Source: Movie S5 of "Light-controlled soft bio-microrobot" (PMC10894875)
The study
The authors use living single cells of the microalga Euglena gracilis, which they call "Ebots", as microrobots. They shine blue LED light (450 nm) of different intensities and durations on the cells and test what it does to their swimming, flagellum beating and body. Cells average about 50 µm long and 9 µm wide; the paper places the eyespot, photoreceptor and flagellum at the head end.

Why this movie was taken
It belongs to the part on cell shape. The text cites it for one targeted cell in open, unconfined fluid under continuous high-intensity light (3000 lx); the frames themselves do not print the intensity or show when the light is on. Single panel, microscope view of one unstained cell, dark green on a blue-violet background. There are no fluorescent markers. The coloured outlines, words and heading were drawn on by the authors and are not part of the specimen. No clock is printed and the frame interval is not stated. Scale bar 20 µm.

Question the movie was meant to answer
What, if anything, happens to the outline and position of the cell during continued illumination, and over what course?

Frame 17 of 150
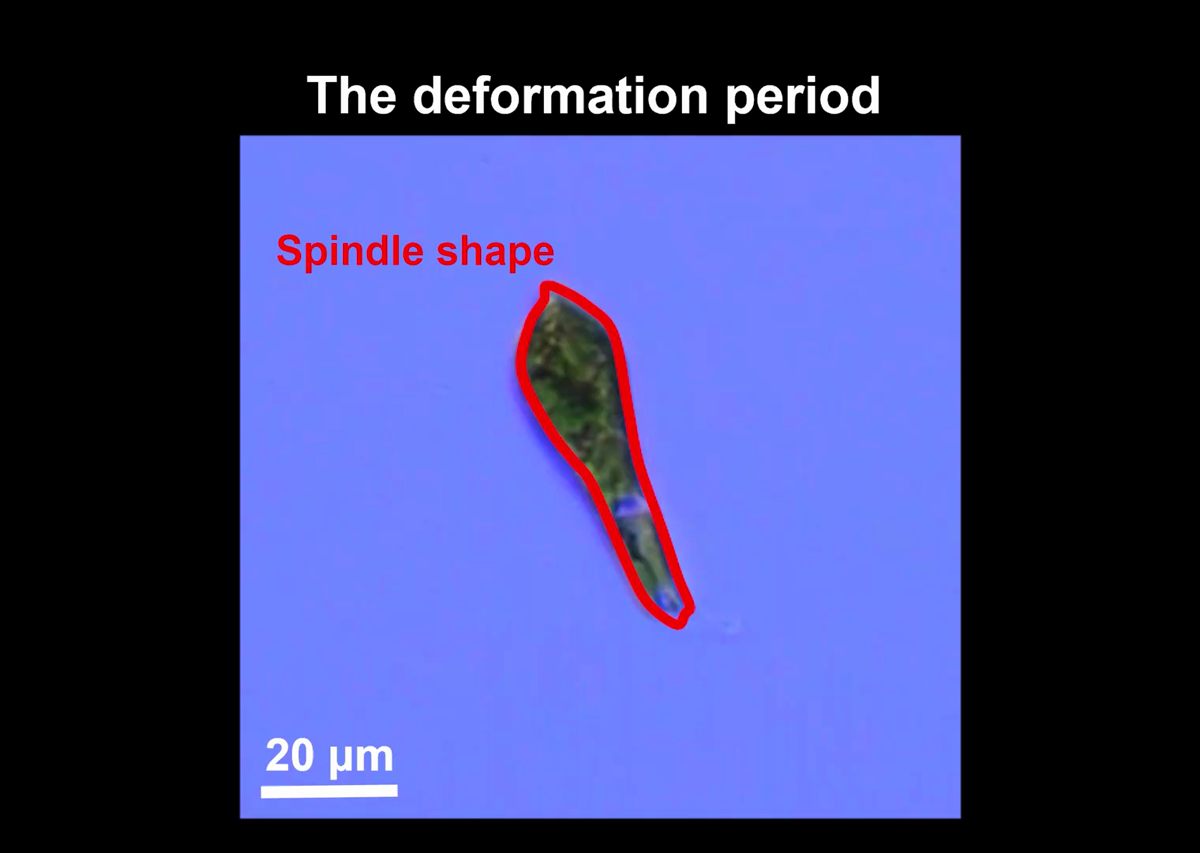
This is a single *Euglena gracilis*, a swimming alga that can also change shape because it has a flexible pellicle instead of a rigid wall. In euglenids generally, the pellicle is made of interlocking protein strips under the plasma membrane, backed by microtubules. Sliding between strips lets the body shorten and round up at nearly constant volume (metaboly). An emergent flagellum normally pulls the cell forward as it rolls. Blue light is sensed near the flagellar base by photoactivated adenylyl cyclase, which makes cAMP, and a sudden increase can trigger turning. The experiment asks whether sustained strong blue light also drives the pellicle to remodel, and whether the cell still travels.

The cell is now extended, about 54 µm long, as the authors' "spindle" outline marks, so its strips have not slid into a rounded form. It is not an even spindle, though: chloroplast-packed cytoplasm fills a broad part about 14 µm wide, while the other end is narrow and paler, with clear inclusions that could be vacuoles, the reservoir or paramylon. A faint thread beyond the narrow end is probably the flagellum, which would make that end the head, but no eyespot is resolved to confirm it. The uneven girth may be early metaboly or this cell's resting shape; one frame cannot show which, or whether it is swimming.

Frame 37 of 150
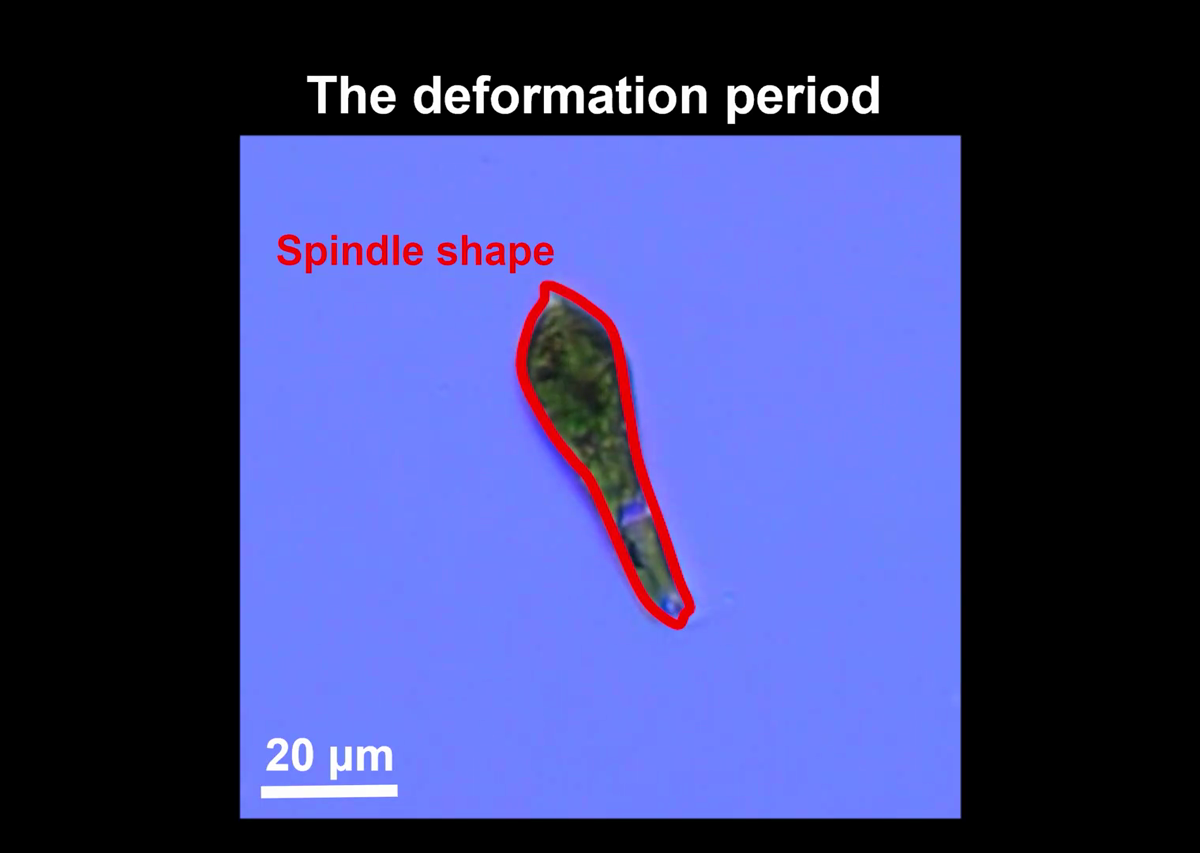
The cell is keeping its extended shape and staying in place while its flagellum moves. The faint thread at the narrow tip points away and back toward the body's broad end at different angles, then becomes shorter and fainter by frame 37. A thread that swings from its base is behaving like a beating flagellum rather than debris, which strengthens the case that the narrow end is the head. Only five different pictures fill these frames, each repeated for four to six frames, so the cell's quiet spell is shorter than the frame count suggests and no beat rate can be read. Across those five pictures the body makes no net progress, so the beating gives little useful thrust. The cell may be lightly stuck to the surface, or the stroke may be altered: in other work strong light switches the Euglena flagellum from a pulling to a turning beat (PMC11588070). The frames cannot separate these.

Inside, the clear inclusion tilts and shifts about 1-2 µm toward the narrow tip, and the body's flank edges slightly past the authors' fixed outline. That probably reflects a slight roll or local pellicle flexing. The cell has neither shortened nor rounded, so large-scale strip sliding is not evident yet.

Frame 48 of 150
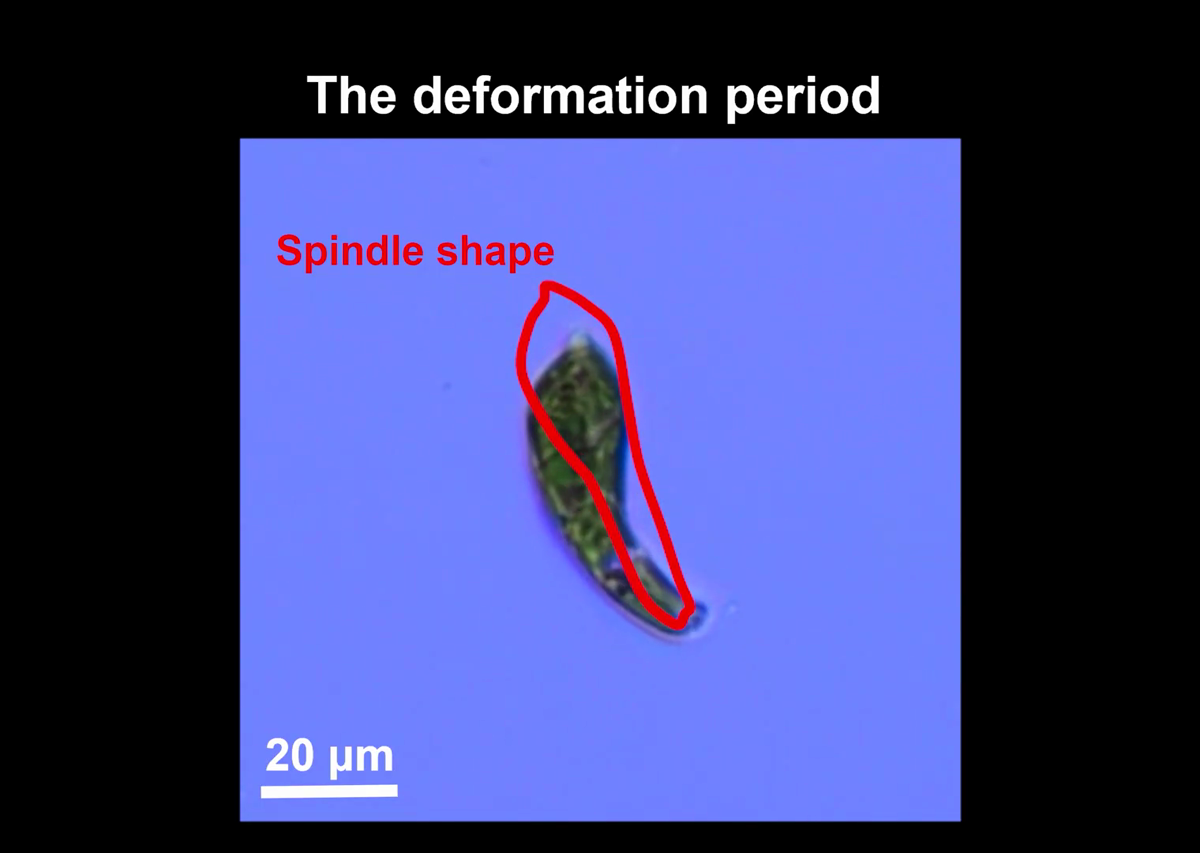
The cell has begun to deform: it shortens and bends into a crescent, drawing its tail end in toward a nearly anchored narrow tip. Frames 37 to 41 repeat one picture, so the quiet start says little about timing; the body changes from frame 43, when one flank bulges, and keeps changing in every frame after. The colourless point at the broad end pulls in about 7-8 µm while the narrow tip advances only 2-3 µm, so this is not whole-cell swimming. End-to-end length falls from about 53 to 47 µm. Length along the curved axis also falls, from about 53 to 50 µm, so true shortening accounts for roughly half of the change and bending for the rest.

Chloroplast-filled cytoplasm now thickens the former neck while the maximum width stays near 14-15 µm, suggesting contents are being redistributed. Pellicle strips probably slide unequally on the two flanks, as in euglenid metaboly. The clear inclusion also changes appearance, so a roll exposing a curved body may contribute. The broad end's colourless point resembles a Euglena tail, supporting the narrow end as the head. The lighting of the field does not change as the bend starts, so the frames show no light step that could have triggered it.

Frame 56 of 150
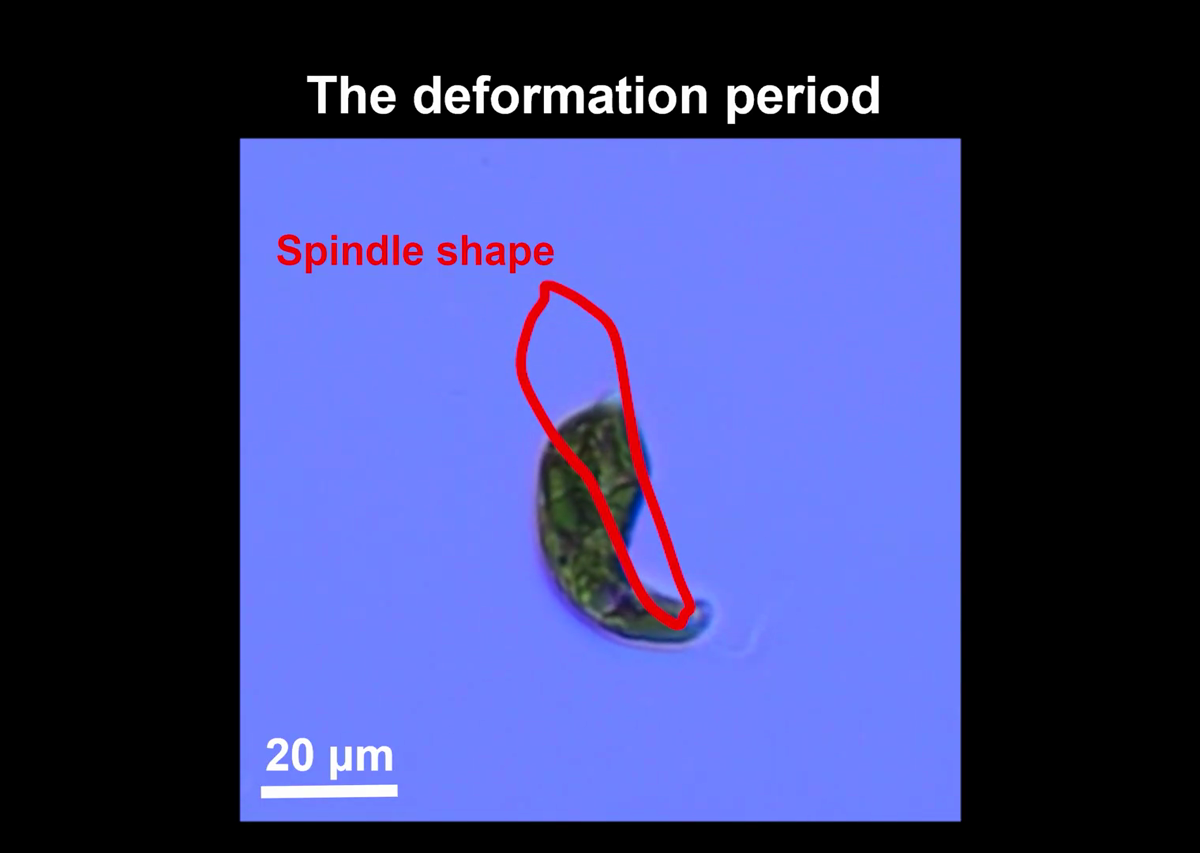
The cell is contracting further as it bends: it pulls its tail in steadily while the head stays put. The colourless tail point travels about 10 µm, but the flagellar tip moves about 1 µm or less, so the cell is folding and shortening in place rather than swimming. End-to-end length falls from about 47 to 37 µm. Length along the curved axis also drops, roughly from 50 to 44 µm, as the body widens slightly, from about 15 to 16 µm. Shortening with widening is what strip sliding at near-constant volume would produce, so metaboly is better supported than before, though some tilt may exaggerate it.

The bend sharpens at the neck, where chloroplast-filled cytoplasm crowds toward the head, probably displaced by the contracting rear. The flagellum becomes clearer and changes angle and curvature beyond the tip, so it remains motile without moving the cell. Whatever drives the contraction has not stopped it, but its trigger remains unseen.

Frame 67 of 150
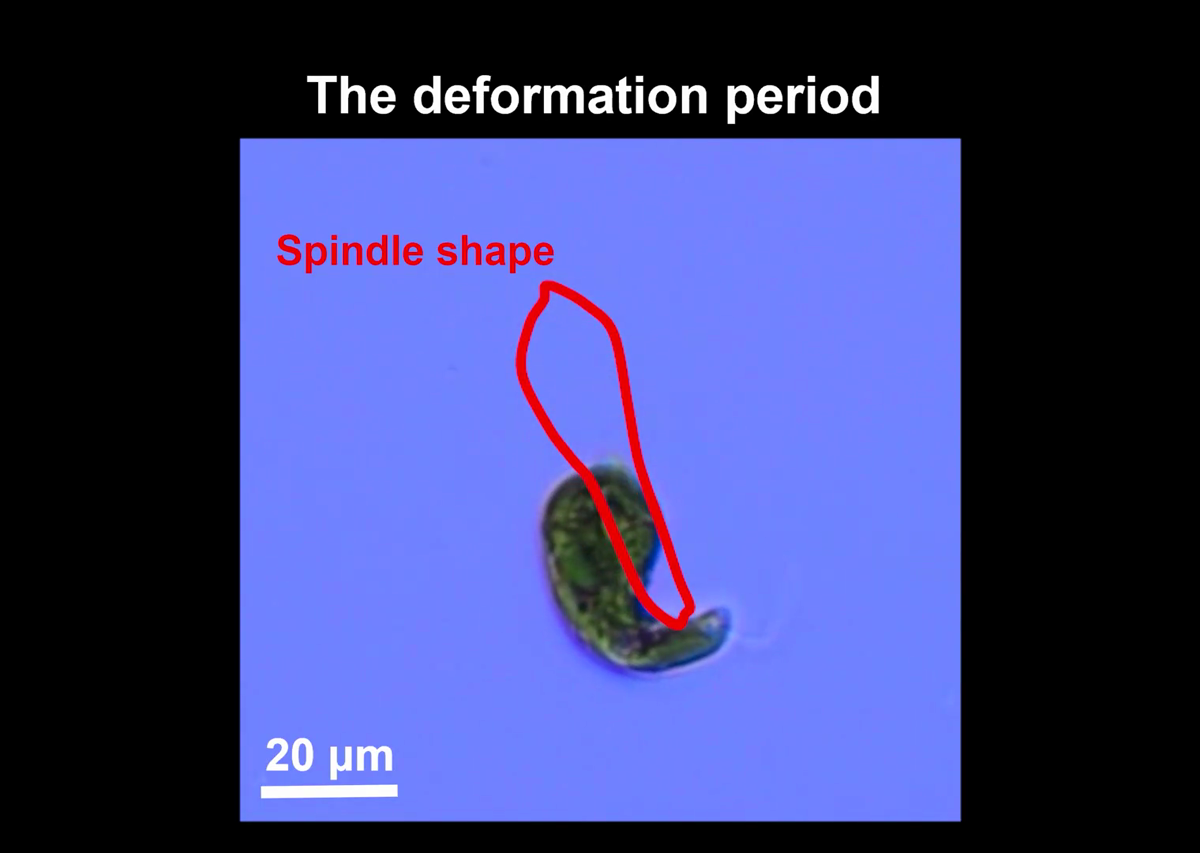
The cell keeps contracting, and its chloroplast-packed rear is turning into a blunt, rounded mass while the neck stays narrow and hooked. Shortening is concentrated in the rear: the tail moves about 10 µm toward the head, a dark patch in mid-body only about 4 µm, and the flagellar tip about 3 µm. The distance from head to tail falls from about 37 to 28-29 µm, and the rear widens slightly, from about 16 to 17-18 µm. This uneven rounding fits pellicle strips sliding more in the rear than in the neck, though continued bending and some roll also contribute. The tail point is now almost absorbed into the rounded end.

The change is gradual, with no pause or re-extension within these frames. The flagellum sweeps through varied arcs throughout, so deformation has not stopped its motor activity. The bend and head shift a few micrometres together, so the head is not firmly anchored; whether the flagellum, the contraction or fluid drift moves them is unclear.

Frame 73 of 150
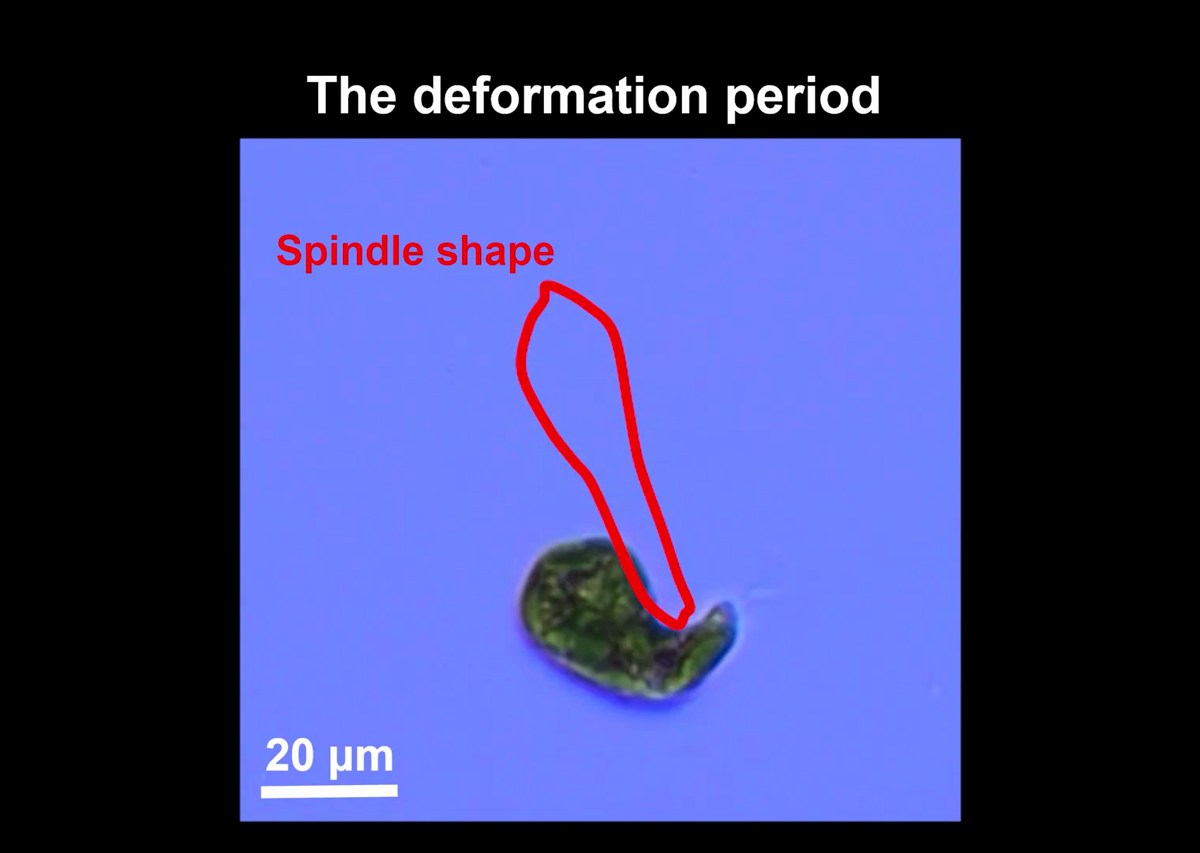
The cell is now turning in place as well as rounding up. Its rear swings about 40° and its head about 30° in the same rotational sense, so the hook largely keeps its bend and the whole cell must be pivoting. The flagellum, which changes from long arc to short stroke between frames, probably supplies some of the turning force. A body changing shape unevenly in viscous fluid can also reorient itself, and drift is not excluded.

The contraction continues underneath, more modestly: the rear shortens by about 2 µm and widens from about 17 to 18-19 µm, and the tail point is no longer distinguishable. This fits further strip sliding at the rear, although roll could alter the apparent girth. The head stays narrow, so rounding remains uneven. The rear edge shifts about 11 µm overall, slowing almost to a stop around frames 70-71 and then speeding up, while the flagellar tip moves only 1-2 µm. Most of that rear movement is rotation, not shortening, and the cell still makes little headway.

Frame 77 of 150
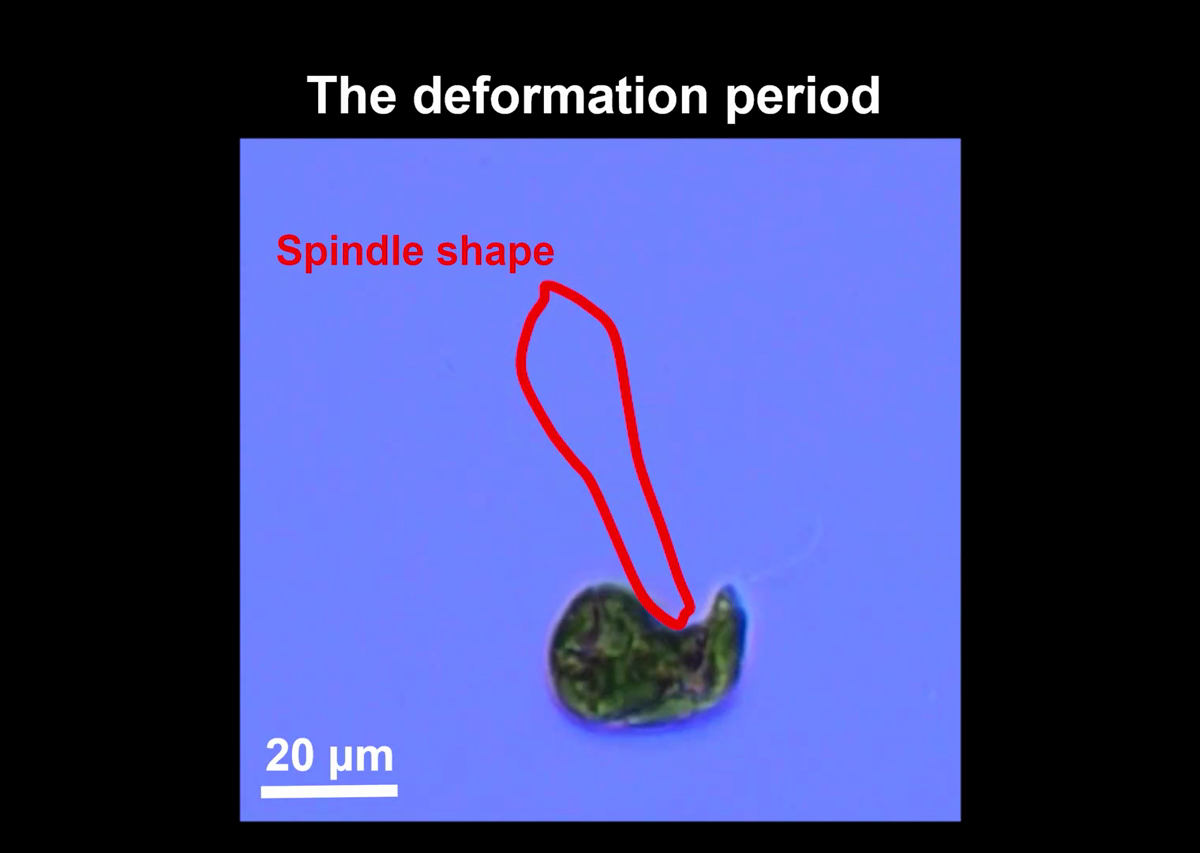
The cell keeps pivoting around its head. Body and hooked neck turn roughly 30° in the same sense as before; the turn continues throughout, with the quickest step, about 15°, between frames 74 and 75. The rear's centre swings about 8 µm and the head tip only about 3 µm, so this is again mainly reorientation with little net travel. The flagellum changes from a short stroke to a recurved loop, then to a long arc of about 15 µm, so it is still active and could supply torque, though drift or the shape change itself could contribute. Turning on the spot with a beating flagellum is also how other Euglena gracilis cells respond to strong blue light (PMC5325543), but nothing here shows that light causes this turn.

The whole cell's span falls by about 2 µm, to roughly 30 µm, while the rear stays near 19 µm across. The rear has therefore almost stopped rounding, and the small loss in span may come from further folding at the neck as much as from pellicle sliding. Green bodies and clear gaps in the rear change arrangement, probably as chloroplasts shift in the shortened cytoplasm, although a slight roll could reveal a different face.

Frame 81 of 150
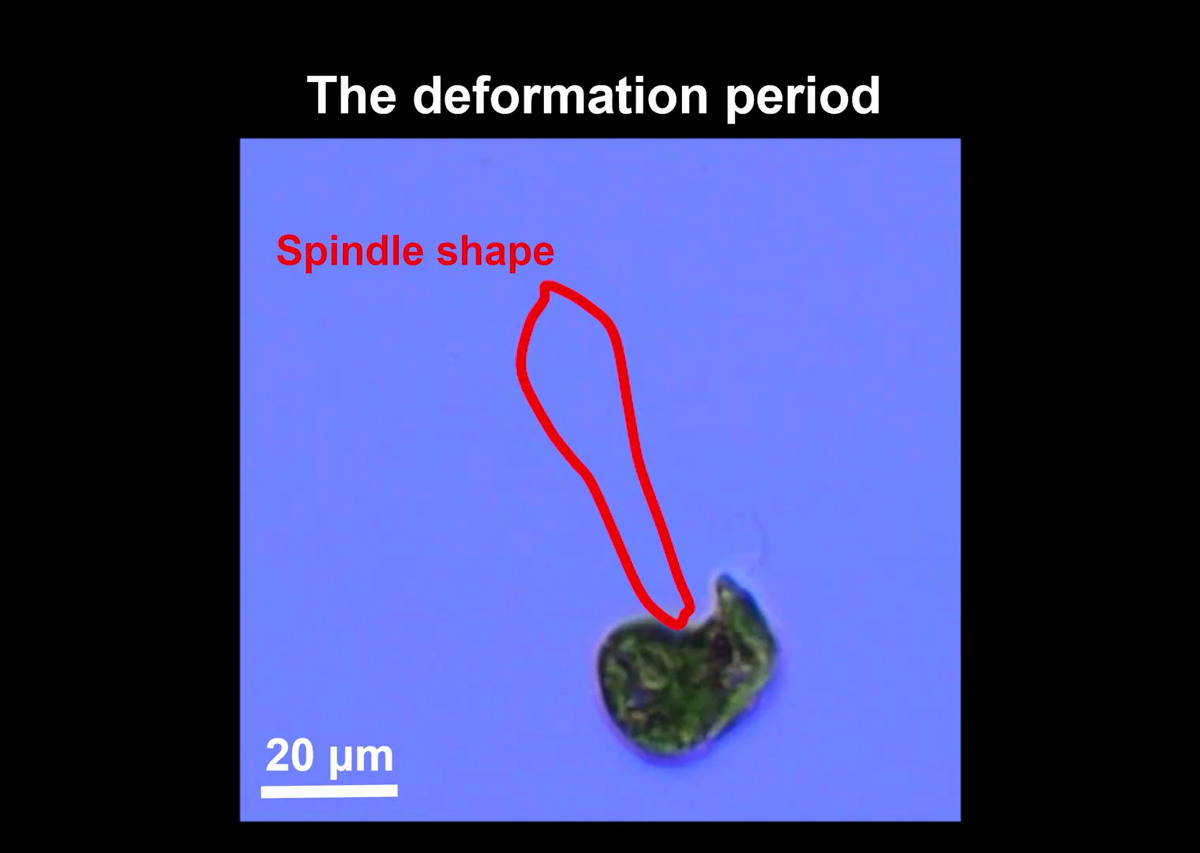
The cell mainly pivots about its head again, with a smaller share of the change coming from continued compaction. Body and neck turn roughly 25-30° in the same sense as before, mostly after frame 79. The rear's centre swings about 8-9 µm while the head tip shifts only 1-2 µm, so the cell still gains little ground. The flagellum goes from a long arc to a short stroke, then to a loop curled above the head. It is clearly motile and could supply torque, though the beat gives little net pull.

The same green bodies and dark patch remain recognisable and turn with the cell, so roll probably contributes little here. That makes the modest drop in span, from about 29 to 27-28 µm, more believable as true shortening. Rear girth stays near 20-21 µm, but the neck's base broadens into the body, suggesting that pellicle remodelling is now reaching the front. The pointed tip and notch remain, so rounding is incomplete.

